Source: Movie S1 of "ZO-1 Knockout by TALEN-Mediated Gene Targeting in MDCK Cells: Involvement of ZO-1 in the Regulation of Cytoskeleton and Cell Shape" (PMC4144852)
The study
The authors use TALEN gene editing to remove the tight junction scaffold protein ZO-1 from cultured dog kidney epithelial cells (MDCK), put it back at different levels, and examine cell-cell junctions, the cytoskeleton and barrier function.

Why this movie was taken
To follow cell-cell junctions live in a stable clone of otherwise wild-type MDCK II cells that express an excess of mouse ZO-1 tagged with the fluorescent protein Venus, in addition to their own ZO-1. The single grey channel is Venus-ZO-1, which marks tight junctions between neighbouring cells. Cells were grown for 3 days on the reverse side of a filter insert, then filmed at 37°C every 30 min for 24 h (60× lens, cooled CCD camera). Five focal planes were taken at each time and the one at tight junction level was chosen. One panel; 49 frames. A clock is printed at lower right; it reads 00:00 in both the first and last frames, probably because it wraps after 24 h. No scale bar is seen in the frames.

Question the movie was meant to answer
What do cell-cell junctions look like over a day in these cells, and does their shape change or stay the same?

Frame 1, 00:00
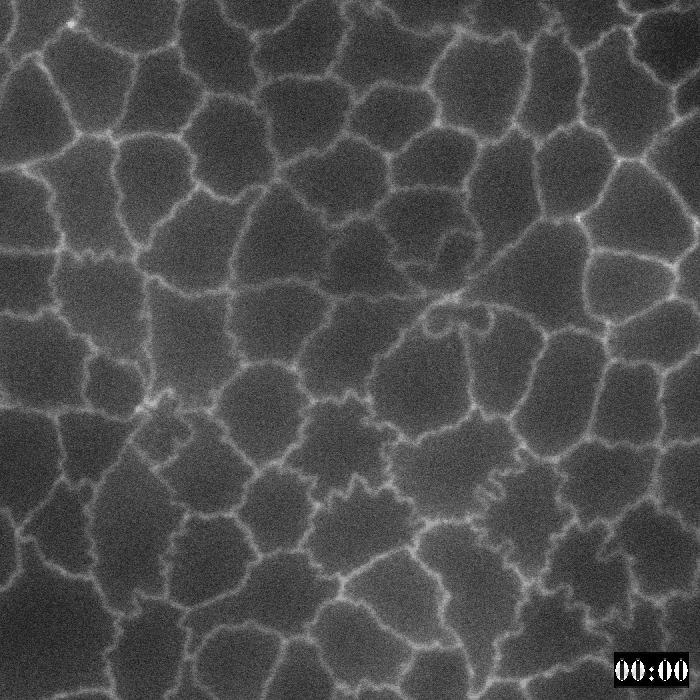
These MDCK cells form a confluent kidney epithelial sheet, each cell sealed to its neighbours near the apex by a tight junction. In this belt, claudins and other membrane proteins limit leakage between cells, while ZO-1 on the cytoplasmic side scaffolds them and links them to actin. A junction's outline reflects a balance: tension along its actomyosin and pull from neighbours tend to straighten it, while slack or surplus membrane, or uneven local pulling from actin attached at right angles, can fold it. Work in other MDCK lines shows that ZO protein levels shift this balance. Here the cells carry Venus-ZO-1 on top of their own, so the movie asks whether junction shape is fixed or keeps being remodelled under excess scaffold.

At the start the barrier belt looks complete: Venus-ZO-1 outlines nearly every cell without obvious gaps, though this does not measure leakiness. A fainter haze over the cell bodies may be unbound ZO-1 or out-of-focus light. Junction shape is strikingly mixed. Many cells share straight or gently arched borders, others meet along scalloped or zigzag ones, and near the centre a few junctions curl into loops. One cell can have both smooth and folded sides, so shape is probably set locally, border by border. Whether these folds are stable, one frame cannot say.

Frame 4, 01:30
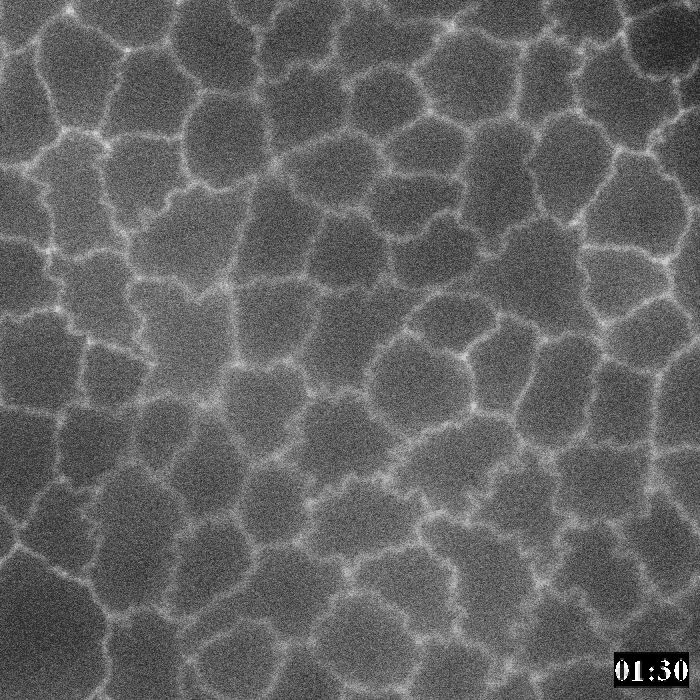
The sheet is remodelling its junctions within tens of minutes while Venus-ZO-1 still outlines the cells. The central loops now need rereading: they were the crumpled borders of two small apical surfaces facing each other across a bright junction point. By 00:30 both had opened into rounded outlines, and by 01:30 they are larger cells with smoother borders. A small, folded cell toward the lower left opens similarly. Such facing pairs are probably daughters of recent divisions expanding their apical surfaces, although no division was seen; extrusion would shrink the apex instead.

Neighbours give way: the elongated cell beside the upper member of the central pair withdraws its tapered tip, and its straight border with the large neighbouring cell becomes kinked, probably as tension is redistributed. Elsewhere, several deep zigzags in the lower half flatten while other borders on the left become more scalloped, so folding seems reversible, though focus varies and limits judgement of fine ripples.

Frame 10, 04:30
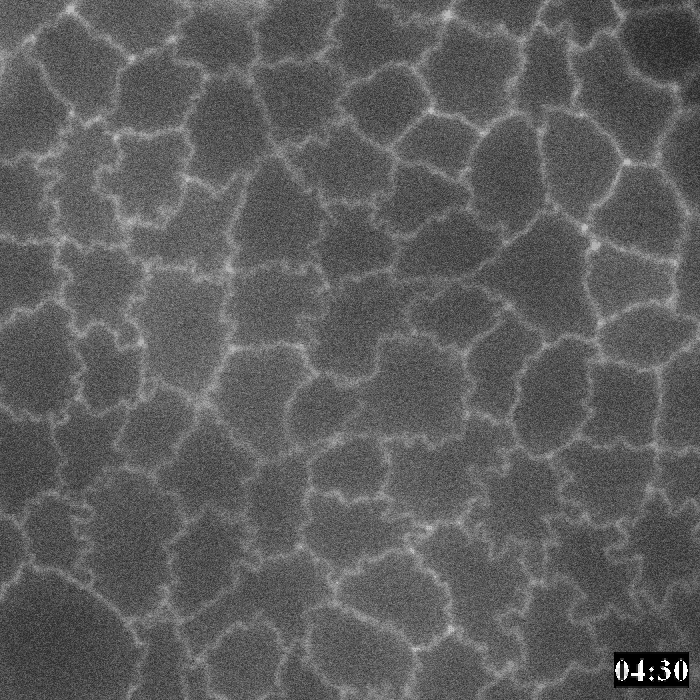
A cell in the middle of the sheet divides while the barrier network is kept around it. It still has one outline at 03:30; by 04:00 two small apical surfaces lie in its place, meeting at a narrow contact, and by 04:30 both have widened. This supports the earlier guess that facing pairs are daughters. The large neighbour on the right has spread toward the division site, its lower border now running almost to where the daughters meet. Probably the cytokinetic ring pulled the mother's junctions inward and drew attached neighbours along, as in other epithelia, while Venus-ZO-1 assembled on the new borders.

Folding meanwhile deepens across much of the left and lower right, where shallow scallops become interlocking lobes, so the earlier flattening was not a lasting trend. Sharper focus may exaggerate fine ripples, but not these deep indentations. Cells toward the upper right largely keep smooth, arched borders. Tension therefore probably differs locally; Venus-ZO-1 alone cannot show it.

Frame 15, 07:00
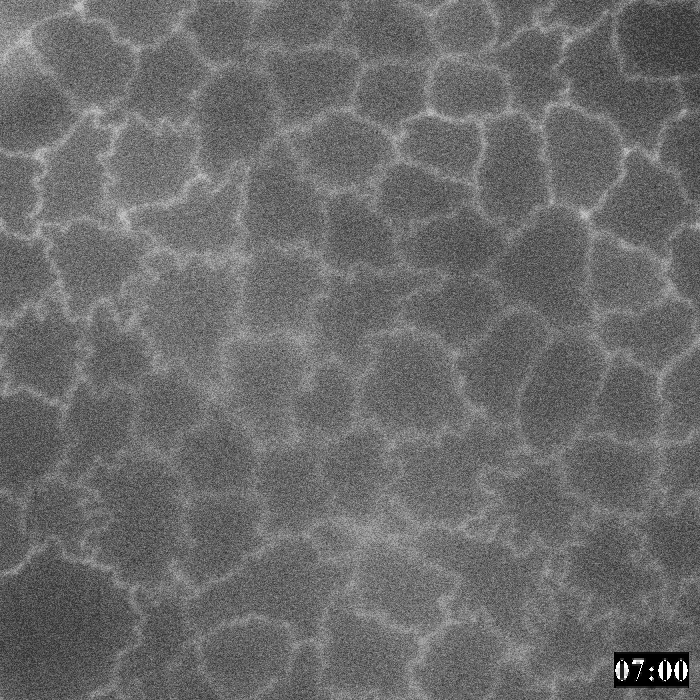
A second division, near the top of the sheet, shows the sequence from before to after. The large, already rounded cell there has only blurred borders at 06:00, which may reflect mitotic height change or focus. By 06:30 it is pinched into two small apical surfaces meeting at a bright Venus-ZO-1 contact, together covering less than half the mother's apical area. By 07:00 both daughters have opened into rounded outlines and regained about 90% of it. The neighbours' borders converge on the furrow, and the narrow cell on the right, whose upper border was sharply crumpled at 06:00, now extends a tip toward it. Probably the cytokinetic ring pulls attached neighbours inward, taking up junction slack while the belt stays continuous.

Folding moves in both directions elsewhere. On the left, deeply lobed borders flatten, one into an almost straight, sharply focused junction. On the right, arched borders around two small cells become scalloped, so the earlier smooth region is not fixed. Smoothing in the centre and lower half cannot be judged because focus has drifted there.

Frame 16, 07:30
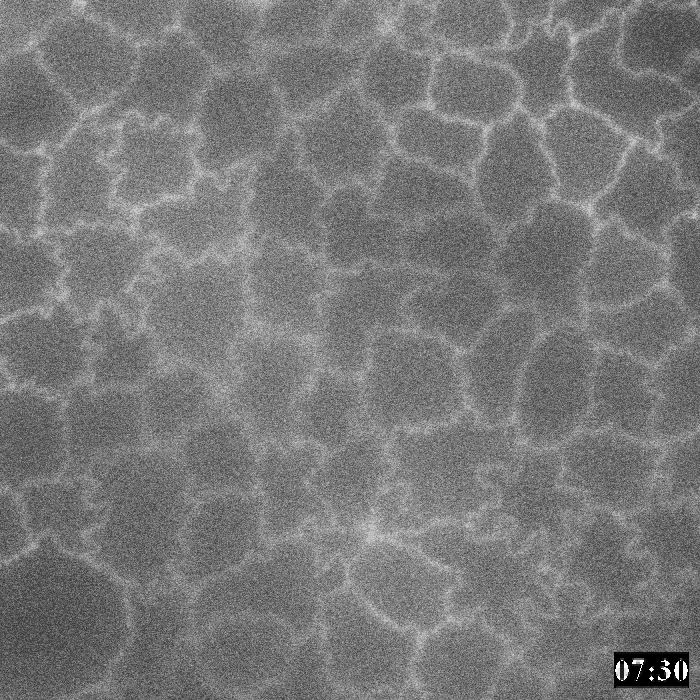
Cell division probably keeps redistributing tension through the sheet, and a third one seems to have happened at its top edge. The single wide apical surface there at 07:00 has been replaced by two smaller ones facing each other across a bright Venus-ZO-1 contact. The neighbours below are drawn toward it: the small cell directly underneath shifts upward, and the previously rounded cell beneath it now extends a pointed tip. The daughters of the earlier division nearby keep widening, and the two cells below them change from rounded to angular, with straighter borders and sharp corners. These junctions probably carry more tension.

In the lower centre, several borders now converge on another bright junction point. This could be a division, an extrusion or a multicellular vertex; one frame cannot decide.

Folding persists alongside this straightening. One left-hand cell is more sharply lobed, and better focus at lower right reveals curled borders, so the smoothing seen there at 07:00 was at least partly a focus effect.

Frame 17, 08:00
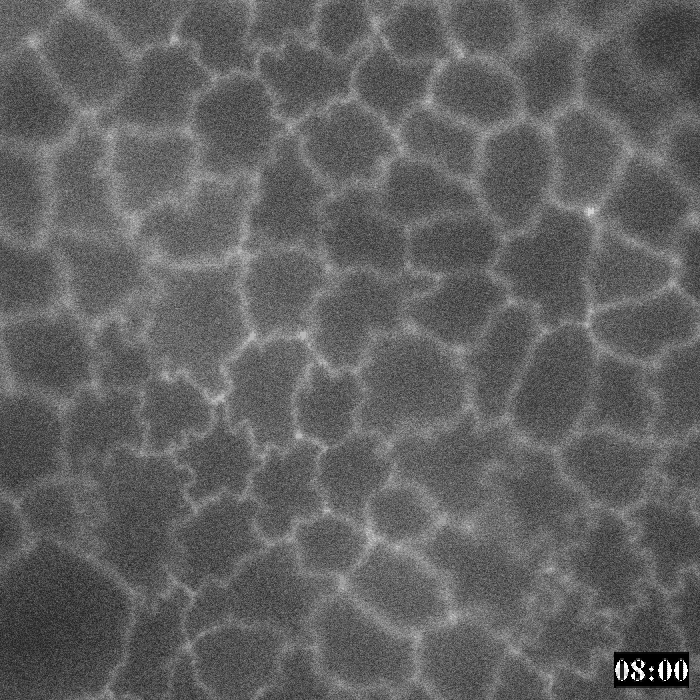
The bright junction point in the lower centre now reads as another recent division. At 07:30 two small, crumpled apical surfaces met there; by 08:00 both have opened into rounded outlines, still joined by a bright Venus-ZO-1 contact. Extrusion would have shrunk the apex instead. The daughters probably expand by unfolding border membrane already present and adding more, and the upper one takes over space from the large cell on its right.

Near the top division, the pair widens, and the neighbour that had extended a pointed tip rounds up again, now with a gently scalloped border. The furrow's pull on neighbours therefore seems transient, its tension probably relaxing within about half an hour.

The deeply lobed cell on the left now has nearly straight sides, probably real flattening, though its borders are blurred. Sharper focus left of centre reveals interlocking borders and bright vertices, but these cannot be called new because 07:30 was too blurred there.

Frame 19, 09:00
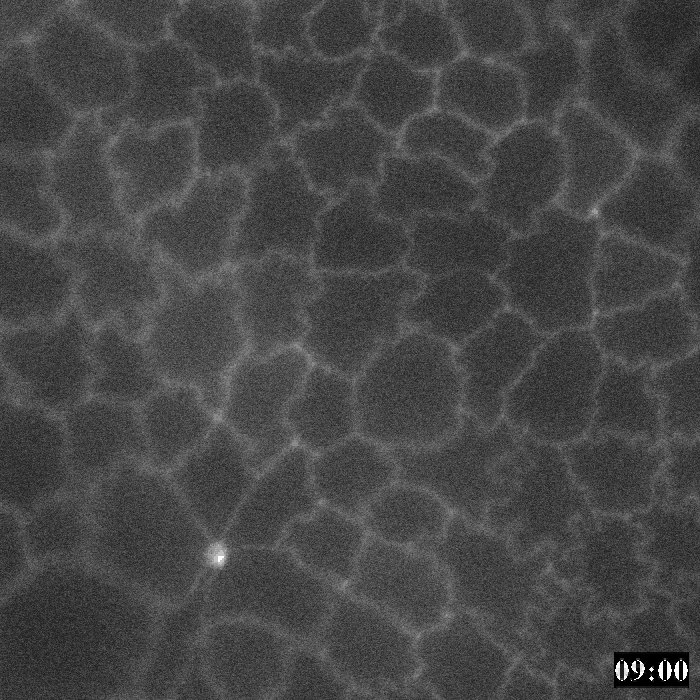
A cell in the lower left is probably being extruded, and its neighbours seal the sheet as its apex closes. It still has a wide, lobed outline at 08:30, but by 09:00 it has collapsed to one intense Venus-ZO-1 spot where neighbouring borders meet like spokes. No paired daughters flank the spot, which argues against division. In other epithelia, actomyosin in the dying cell and its neighbours contracts to close the gap; neither actin nor cell death is visible here. The spot may be compacted junction material or the shrunken cell itself.

The pull also tests the folds: the star-shaped cell above becomes a smooth kite and its lobed right-hand neighbour a straight-sided wedge, so these junctions probably held slack that tension draws out within 30 minutes. The effect is local: lower-right borders stay curled, while a cell at upper left and another at upper right become indented. The general dimming probably reflects display scaling to the bright spot, not ZO-1 loss.

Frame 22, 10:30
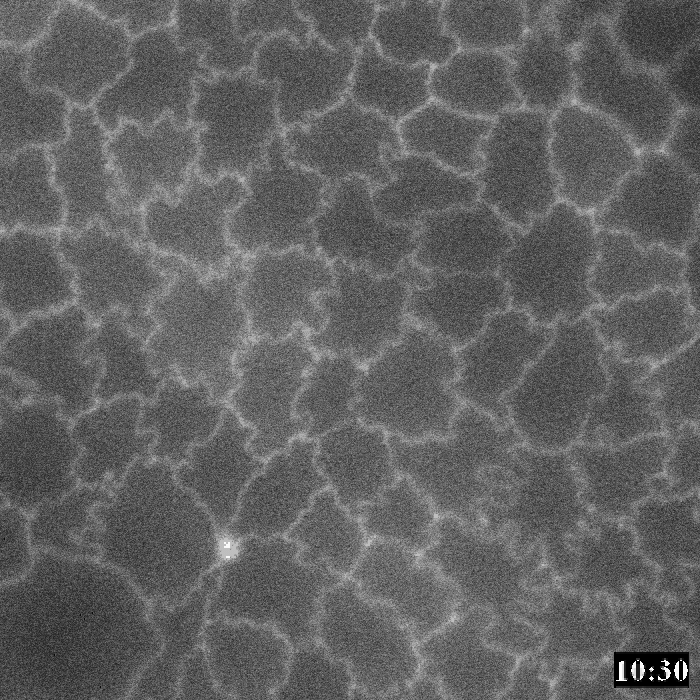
The sheet stays closed around the probable extrusion site while the pull it exerted seems to ease, letting nearby junctions fold again. The bright Venus-ZO-1 spot lasts 90 minutes with neighbours still meeting at it, and no paired apical surfaces open from it, which strengthens the case for extrusion over division. The spot itself could be retained junction material or a cell remnant.

The kite-shaped cell above it shows the recovery. Its upper right border is nearly straight at 09:00, kinks by 09:30 and is lobed by 10:00, while the sides reaching the spot stay straighter, though by 10:30 one bows and the other ripples slightly. Tension therefore probably persists longest next to the spot.

Elsewhere, the heart-shaped cell at upper left becomes many-lobed and the large rounded cell in the centre turns jagged, whereas a small cell just below the earlier top division, notched at 09:00, straightens into a polygon. Sharper focus exposes fine ripples, but not these outline changes, so folding remains reversible and local.

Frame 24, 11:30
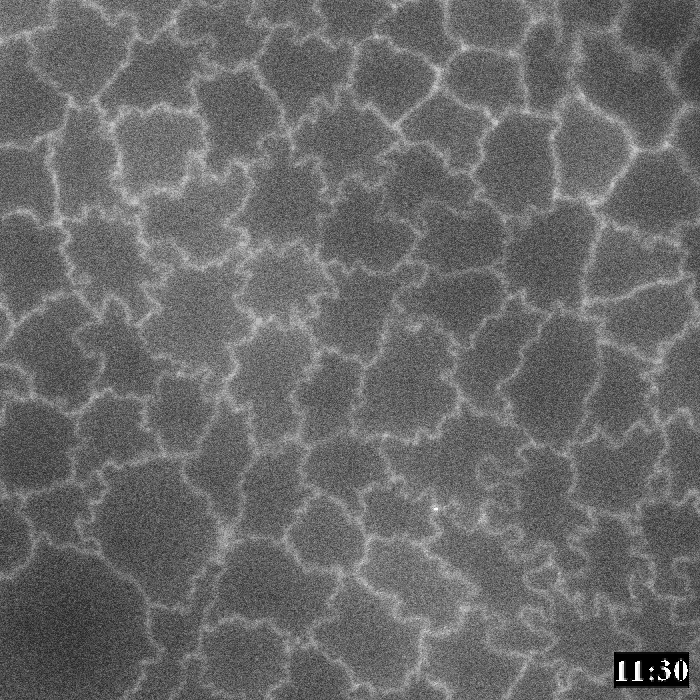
The epithelium clears the bright remnant at the probable extrusion site and stays closed beneath it. The Venus-ZO-1 spot broadens at 11:00 and is gone from this plane by 11:30, leaving ordinary junctions converging on a modestly bright vertex. The neighbours may have shed it apically, taken it up or disassembled it, or it may have moved out of focus. No paired apical surfaces appear, which further supports extrusion.

Folding elsewhere keeps reversing, even within one border. On the left, a cell with a jagged outline smooths by 11:00 and is scalloped again by 11:30, while the cell above it loses its deep upper notches and becomes nearly square. A finger formed by 11:00 on the small cell below persists, but broader. Near the top, a smooth-sided cell becomes star-shaped; at the right edge, two stacked cells straighten their shared border. Sharper focus adds fine ripples, but opposite changes in nearby cells suggest local shifts in tension or slack, probably through actomyosin. They almost cancel within this hour, yet the sheet has become more folded overall: a typical border is now about 11% longer than its straight span, against about 4% at the start.

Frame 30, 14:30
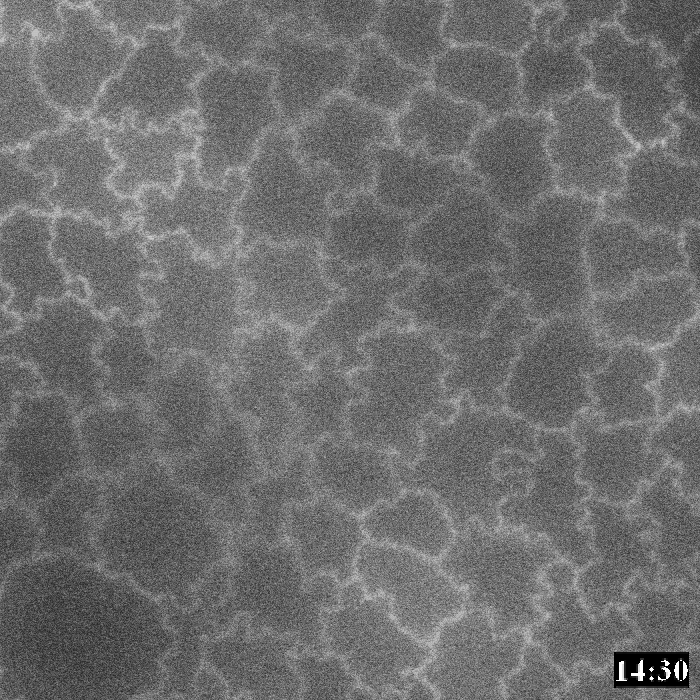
The junctions keep trading slack for tension without any clear division or extrusion, so those events can bend borders but are not needed for folding. At upper left, the nearly square cell grows interlocking lobes by about 13:00 and keeps them. At upper right, the smooth-sided cell turns scalloped by 14:30, and the straight border between the two stacked cells below becomes wavy. At lower right the change runs the other way: tangled borders partly unfold, and a jagged cell takes on a smooth, rounded outline, mostly after 13:30. Local actomyosin tension and pulling from attached actin probably shift cell by cell, with Venus-ZO-1 following the reshaped belt.

Some folds last longer. A deep curl between two lower-right neighbours survives all three hours, though it changes between hook, S and near-loop. A folded junction can therefore persist as a feature while its shape stays mobile. Poor focus in the lower left and centre makes smoothing there uninterpretable.

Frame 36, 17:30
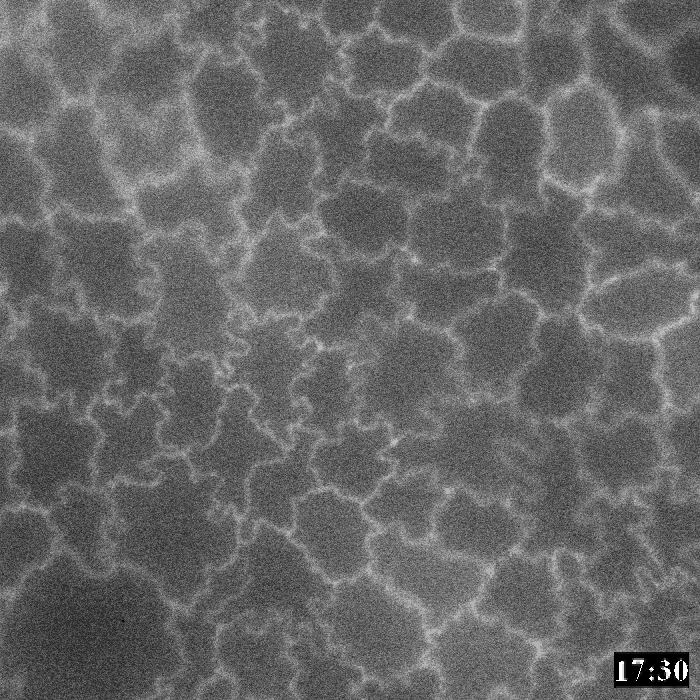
A cell toward the lower right divides, and its daughters' expansion reshapes the neighbours, some for hours. One large, scalloped outline at 14:30 becomes two apical surfaces by 15:00, meeting at a bright, narrow Venus-ZO-1 contact. Both widen until about 16:00, together exceeding the mother's apical area, then change little in size. The oval neighbour above left becomes angular, then crumpled and about a quarter smaller by 15:30, probably because the upper daughter compresses its slack border; it regains most of that area by 17:00. The elongated neighbour below draws to a wedge pointing at the contact and still keeps it at 17:30, so neighbours do not always relax within half an hour, as one did earlier.

The deep curl nearby survives this division, still changing shape, so such folds can outlast local pulling. At upper right, the scalloped cell is smooth and rounded by 15:00 and stays so without dividing, favouring lasting border tension over brief mitotic rounding. Upper-left lobes seem to flatten after 15:30, but blur there, and sharper focus at lower left, prevent judging fine folds.

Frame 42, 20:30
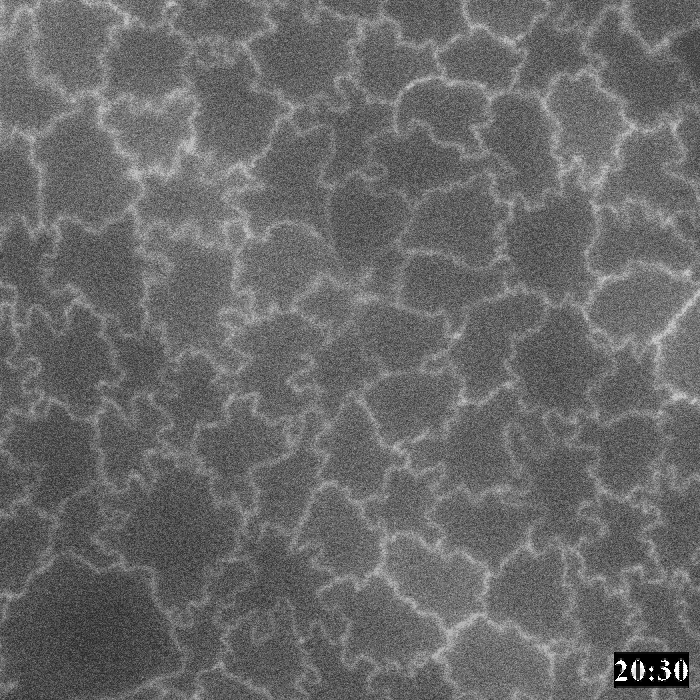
The sheet replaces one apical surface with two without breaking its barrier belt, this time in the centre. The large cell there becomes smoother-sided by 18:00, and by 18:30 two small apical surfaces meet where it was. The right-hand neighbour is drawn from a polygon into a wedge aimed at their contact, and the left-hand one also sends a tip toward it. Probably the cytokinetic ring pulled these attached junctions inward. The daughters widen quickly by 19:00, then more slowly, and their narrow contact lengthens into a shared border marked by Venus-ZO-1. The right-hand neighbour remains elongated and bent two hours later, so division can leave a lasting shape change. Just above this pair, an irregular cell has lost its single outline by 20:30, leaving small hazy surfaces beside a bright contact; it may be dividing too.

At upper right, the cell that had been smooth since 15:00 is scalloped by 20:00 and more sharply indented by 20:30, without dividing. Its probable border tension therefore lasted hours but was still reversible; slack or uneven actin pulling may now dominate. Blur left of centre prevents judging fine folds there.

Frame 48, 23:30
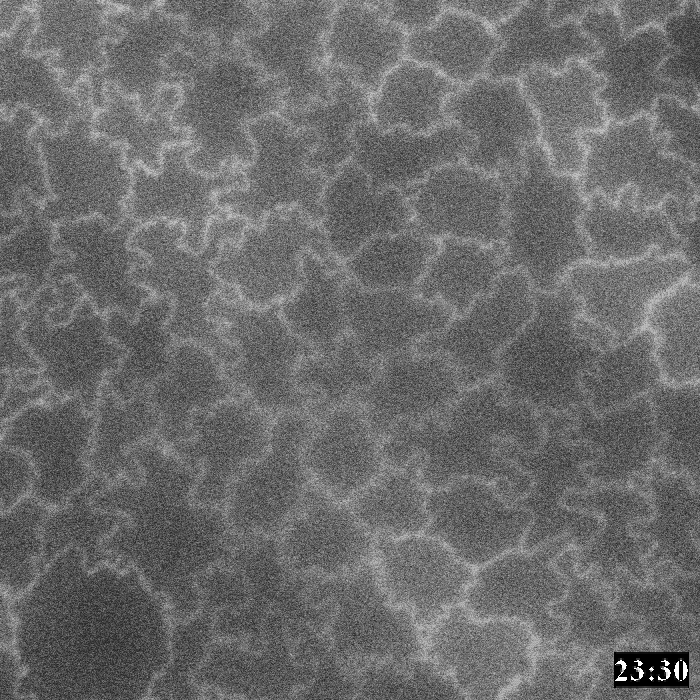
Another cell divides while the belt is kept around it, just above the pair born at 18:30. The irregular cell there, one outline at 20:00 and already pinched at a bright Venus-ZO-1 contact at 20:30, is two apical surfaces by 21:00. By 21:30 they have widened beyond the mother's apical area, and both persist. The round neighbour above stretches a tip toward their contact at 21:00 and largely withdraws it within the next hour, probably as the cytokinetic ring's pull fades. The bent neighbour of the earlier central division straightens but stays elongated, so that deformation partly relaxes.

Folding also changes away from the divisions. At upper right, the cell indented at 20:30 loses its scallops by 21:30 and then tapers into a wedge, its left border nearly straight by 22:30. The rounded cell below it also becomes wedge-shaped, with a straight upper border, yet a border between them throws narrow Venus-ZO-1 fingers by 22:30, still partly visible at 23:30. Actomyosin probably tightens some junctions while sideways pulling or excess membrane folds others. Near the top, the notched, crescent-shaped cell gradually rounds up without dividing. At upper left, the notched cell becomes a deeply lobed star.

Nearly a day in, mobile junction shapes coexist with a largely continuous belt. Blur across the centre and lower half makes apparent smoothing there uninterpretable.

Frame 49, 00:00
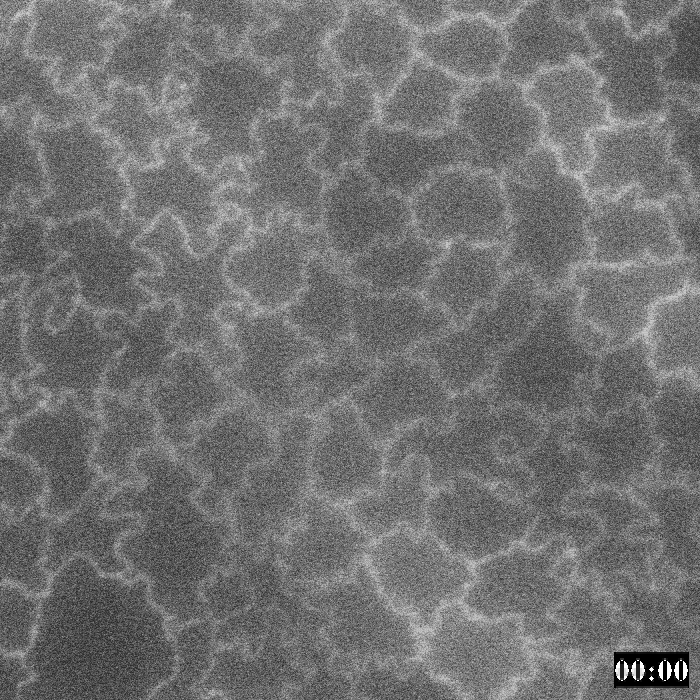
At 24 h (the clock has wrapped), the sheet is still reshaping junctions within half an hour, with no clear division or extrusion. At lower left, the large cell narrows: its bowed left side straightens and shifts inward as a small neighbour occupies more of that flank, and its crumpled upper edge becomes a smooth peak. The border just above instead bends into a deeper S. Tension and slack probably shift between adjoining junctions, although focus has also changed here.

At upper right, the narrow fingers shrink to shallow kinks, and the rounded cell near the top becomes a straighter-sided polygon. Those fingers were therefore transient, drawn out by renewed tension along the border or released by weaker sideways pulling.

Over the day, Venus-ZO-1 outlines a largely continuous belt while its shape remains mobile: folds appear, flatten and return, with or without nearby divisions. The balance nevertheless drifts toward folding. A typical border goes from about 4% to about 15% longer than its straight span, and strongly winding borders from about one in 25 to about one in four, most at upper left and least at upper right. Without control cells or an actin marker, this movie cannot show whether excess ZO-1 causes that behaviour, or how leaky the barrier is.

